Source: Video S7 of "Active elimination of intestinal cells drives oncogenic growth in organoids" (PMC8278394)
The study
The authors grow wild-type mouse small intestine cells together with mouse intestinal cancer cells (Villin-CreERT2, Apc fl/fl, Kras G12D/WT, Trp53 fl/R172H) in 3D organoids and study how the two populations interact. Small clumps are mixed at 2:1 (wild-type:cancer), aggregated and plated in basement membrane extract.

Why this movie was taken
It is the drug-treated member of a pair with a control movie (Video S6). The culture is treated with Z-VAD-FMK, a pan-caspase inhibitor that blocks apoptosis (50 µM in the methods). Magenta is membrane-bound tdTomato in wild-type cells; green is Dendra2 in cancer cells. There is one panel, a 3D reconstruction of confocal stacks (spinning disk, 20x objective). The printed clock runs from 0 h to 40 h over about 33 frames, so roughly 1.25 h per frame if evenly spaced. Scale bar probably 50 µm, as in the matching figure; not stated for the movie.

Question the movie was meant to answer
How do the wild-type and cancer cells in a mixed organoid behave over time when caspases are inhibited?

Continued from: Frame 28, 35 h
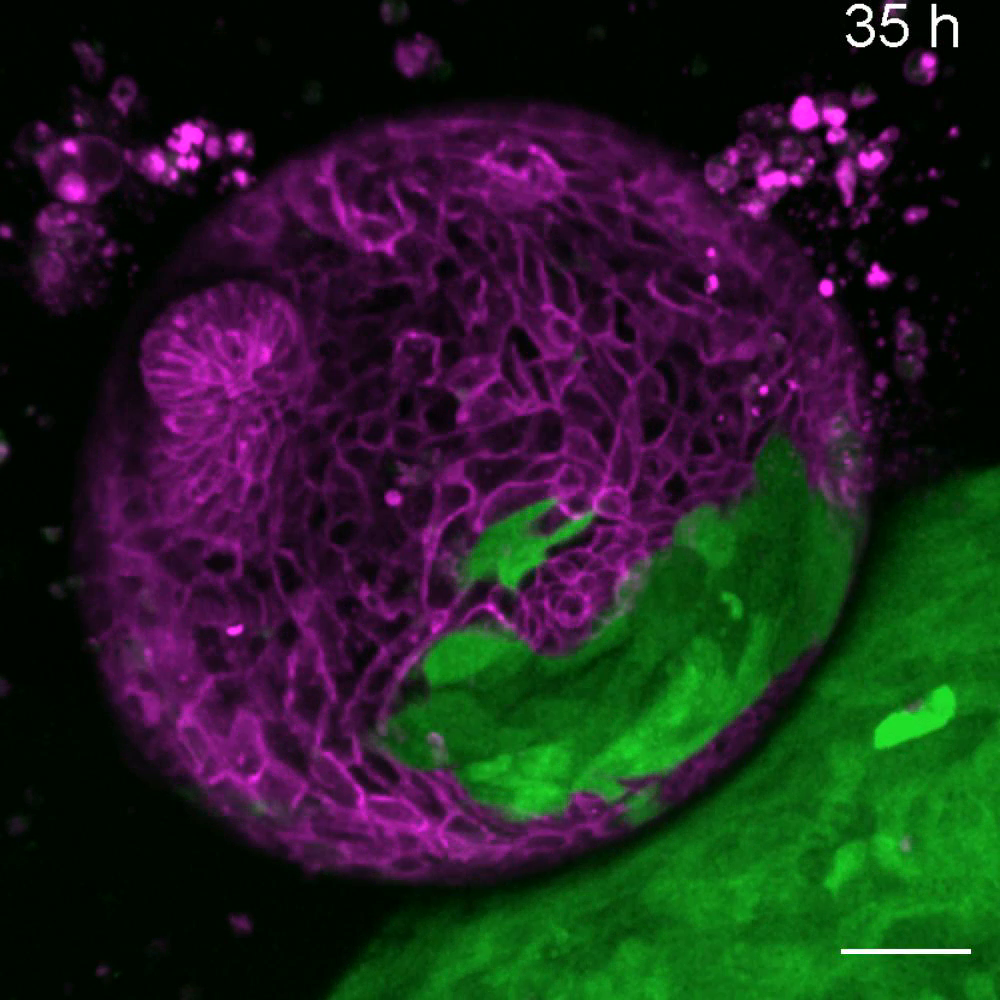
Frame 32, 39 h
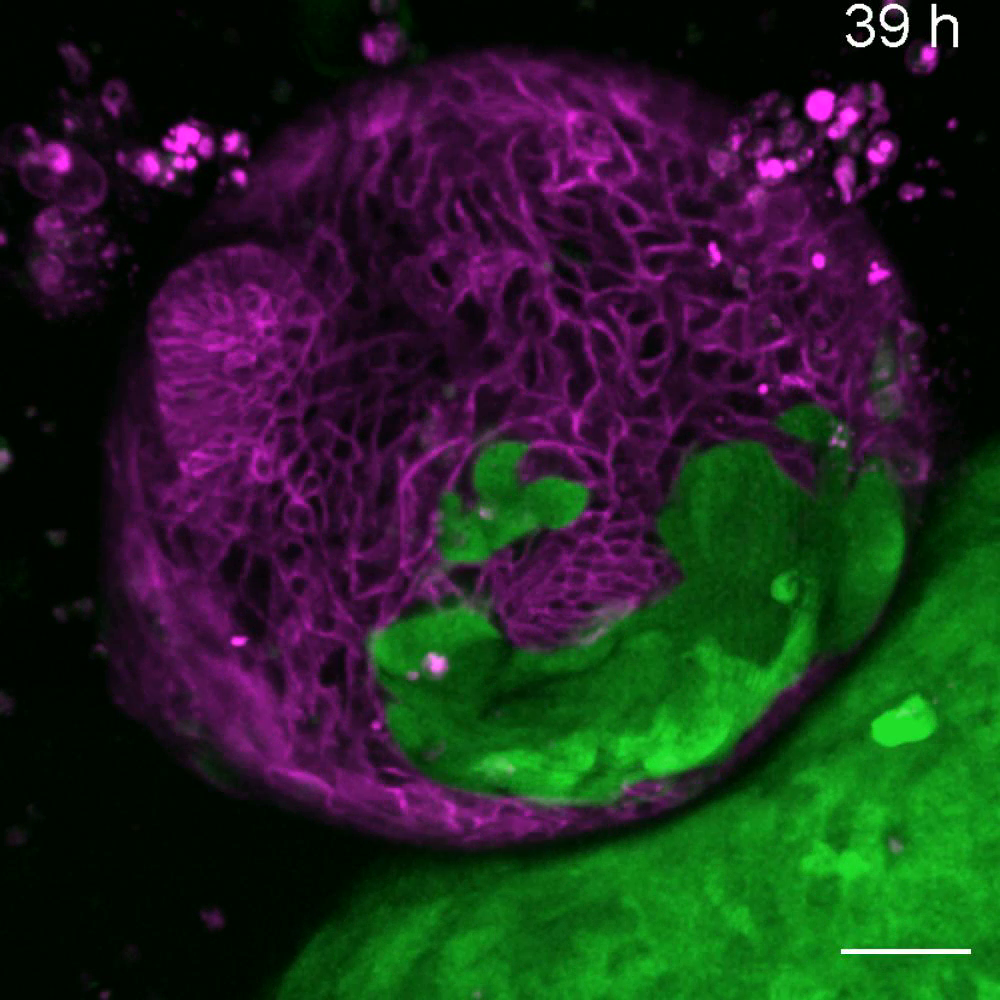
The cancer territory now expands faster than the shell that carries it. The organoid gains only about 4% in width, yet the visible cancer area grows by roughly 30% while the wild-type area barely changes. Cancer cells may be spreading or multiplying, but the crypt-like bud also slides toward the opposite rim, so the shell is probably turning to show more of the cancer side. This is not yet evidence that wild-type cells are being lost.

The cobblestone wild-type cells beside the cancer patch form a denser, slightly larger oval of small, narrow outlines. Their lasting crowding makes an emerging crypt-like zone more plausible, but compression between the cancer groups could look similar. The established bud broadens and keeps its packed cells.

The cancer cells regroup into rounded lobes. One margin of the main patch smooths into a convex curve, its upper tip splits into a dome and smaller groups with wild-type cells between them, and the forked island becomes lobed while staying separate. Tension at the border between genotypes could round these edges.

A bright tdTomato body with a small satellite appears over the cancer patch between 37 and 38 h, joining a fainter one already there; another lies over the forked island at 39 h. They may be shed or engulfed wild-type fragments, so a little wild-type material is probably being lost even with caspases inhibited. A few bodies do not amount to clearance, and wild-type cells still cover most of the visible shell.

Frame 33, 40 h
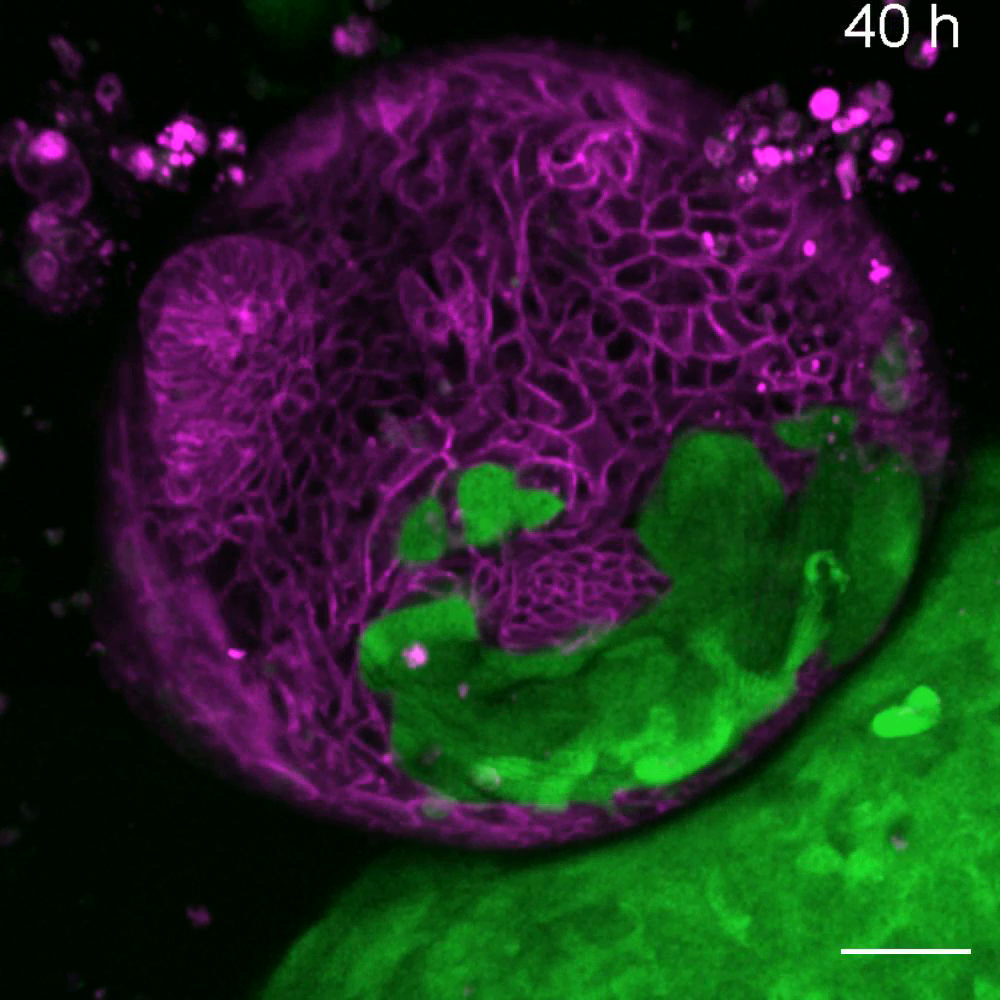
The mixed organoid stays sealed and changes little in size in its final hour, while wild-type cells still cover about three quarters of its visible surface. On the upper flank their uneven, wavy mesh gives way to larger polygons with straighter edges, probably as cells stretch and junctions come under tension, though a change in the depth shown could add to this. The crypt-like bud keeps its radial fan of tall cells, and the crowded oval between the cancer groups persists.

The forked cancer island separates into two visible groups with tdTomato outlines between them, so intermixing is still changing; thin connections could be hidden. The bright tdTomato body travels with the cancer patch, and fainter ones remain over it, which suggests attachment or engulfment.

Over 40 h, the wild-type epithelium persists and remodels without obvious clearance. In the companion movie without the inhibitor, a mixed organoid that starts with a similar cancer share ends with cancer cells over most of its visible shell and many tdTomato bodies over them. The contrast fits caspase-dependent elimination of wild-type cells, but it compares one organoid with one organoid, and only cell counts can test it.

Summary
The mixed organoid is a closed epithelium shared by wild-type cells and cancer cells around what is probably a fluid-filled lumen. It shrinks near 2 h, inflates until about 28 h, loses roughly a tenth of its width by 30 h, and refills to about 2.5 times its starting width by 40 h. Fluid secretion interrupted by brief leaks is the likely cause. Wild-type flank cells spread as it fills and recoil when it empties, whereas the cells of one bulge become tall and radially packed by 10 h, forming a crypt-like bud that persists and broadens. In wild-type organoids too, crypts that have already budded keep their shape when the lumen is inflated [PMC11999871].

Cancer cells begin as a smooth cap. From about 13 h their border becomes irregular; groups separate, rejoin and separate again, with wild-type cells between them, and the main patch is lobed by 39 h. Their share of the visible shell falls from about a third to an eighth by 20 h, then climbs to about a quarter by 40 h. Wild-type cells beside the patch crowd into a dense oval from 34 h. Stretching and turning of the shell alter these areas, so they are a poor measure of cell number.

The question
This movie answers the question partly. With caspases inhibited, wild-type cells persist beside cancer cells for 40 h, remodel and maintain a crypt-like bud. They still hold about three quarters of the visible shell at the end, and no wave of loss appears at the border. In the companion movie without the inhibitor, cancer cells go from under 40% to more than 80% of the visible shell over the same time, and dozens of tdTomato bodies lie over them, against a handful here. Dimming of deep tdTomato exaggerates the control's loss, but the direction is clear.

The contrast supports caspase-dependent elimination of wild-type cells, and later work from the same group states that blocking apoptosis is sufficient to block this competition in the intestine [PMC11068562]. It does not prove it here: these are two single organoids of different size and layout, cells were not counted, and no caspase reporter confirms the block. Protection may also be incomplete: from 35 to 39 h the visible cancer area grows about 30% while the wild-type area barely changes, partly because the shell turns, and a few tdTomato bodies appear over the cancer cells from 29 h. Cell counts across many organoids are needed.

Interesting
1. Wild-type material still breaks off despite the drug. Outside, a compact tdTomato body at 0 h is a cluster of swollen, rounded bodies by 10 h and scattered by 25 h; within the organoid, bodies lie on or in cancer cells at 29 h and from 32 h on. Z-VAD-FMK with TNF causes necroptosis in an intestinal cell line [PMC5689721], so a caspase-independent death is possible, but its route is a guess, and the outer cells may have been damaged before the movie. Test with a membrane-permeability dye, phospho-MLKL staining and a RIPK1 or RIPK3 inhibitor, and use depth sections to separate engulfment from overlap.

2. Wild-type cells crowd into a dense oval between cancer groups (34-40 h). This could be a new crypt-like zone supported by local signals, or compression. The crowding is clear; its identity is uncertain. Test with Lgr5 or Olfm4, lysozyme and EdU labelling, plus laser cuts to measure tension.

3. The mixed organoid leaks and reseals while the cancer-only cyst keeps growing. Junctions at the mixed border may be weak points, but wild-type epithelium could also rupture by itself. The deflation is clear, its site unknown. Test with luminal dextran and ZO-1 imaging, comparing pure wild-type, pure cancer and mixed organoids.

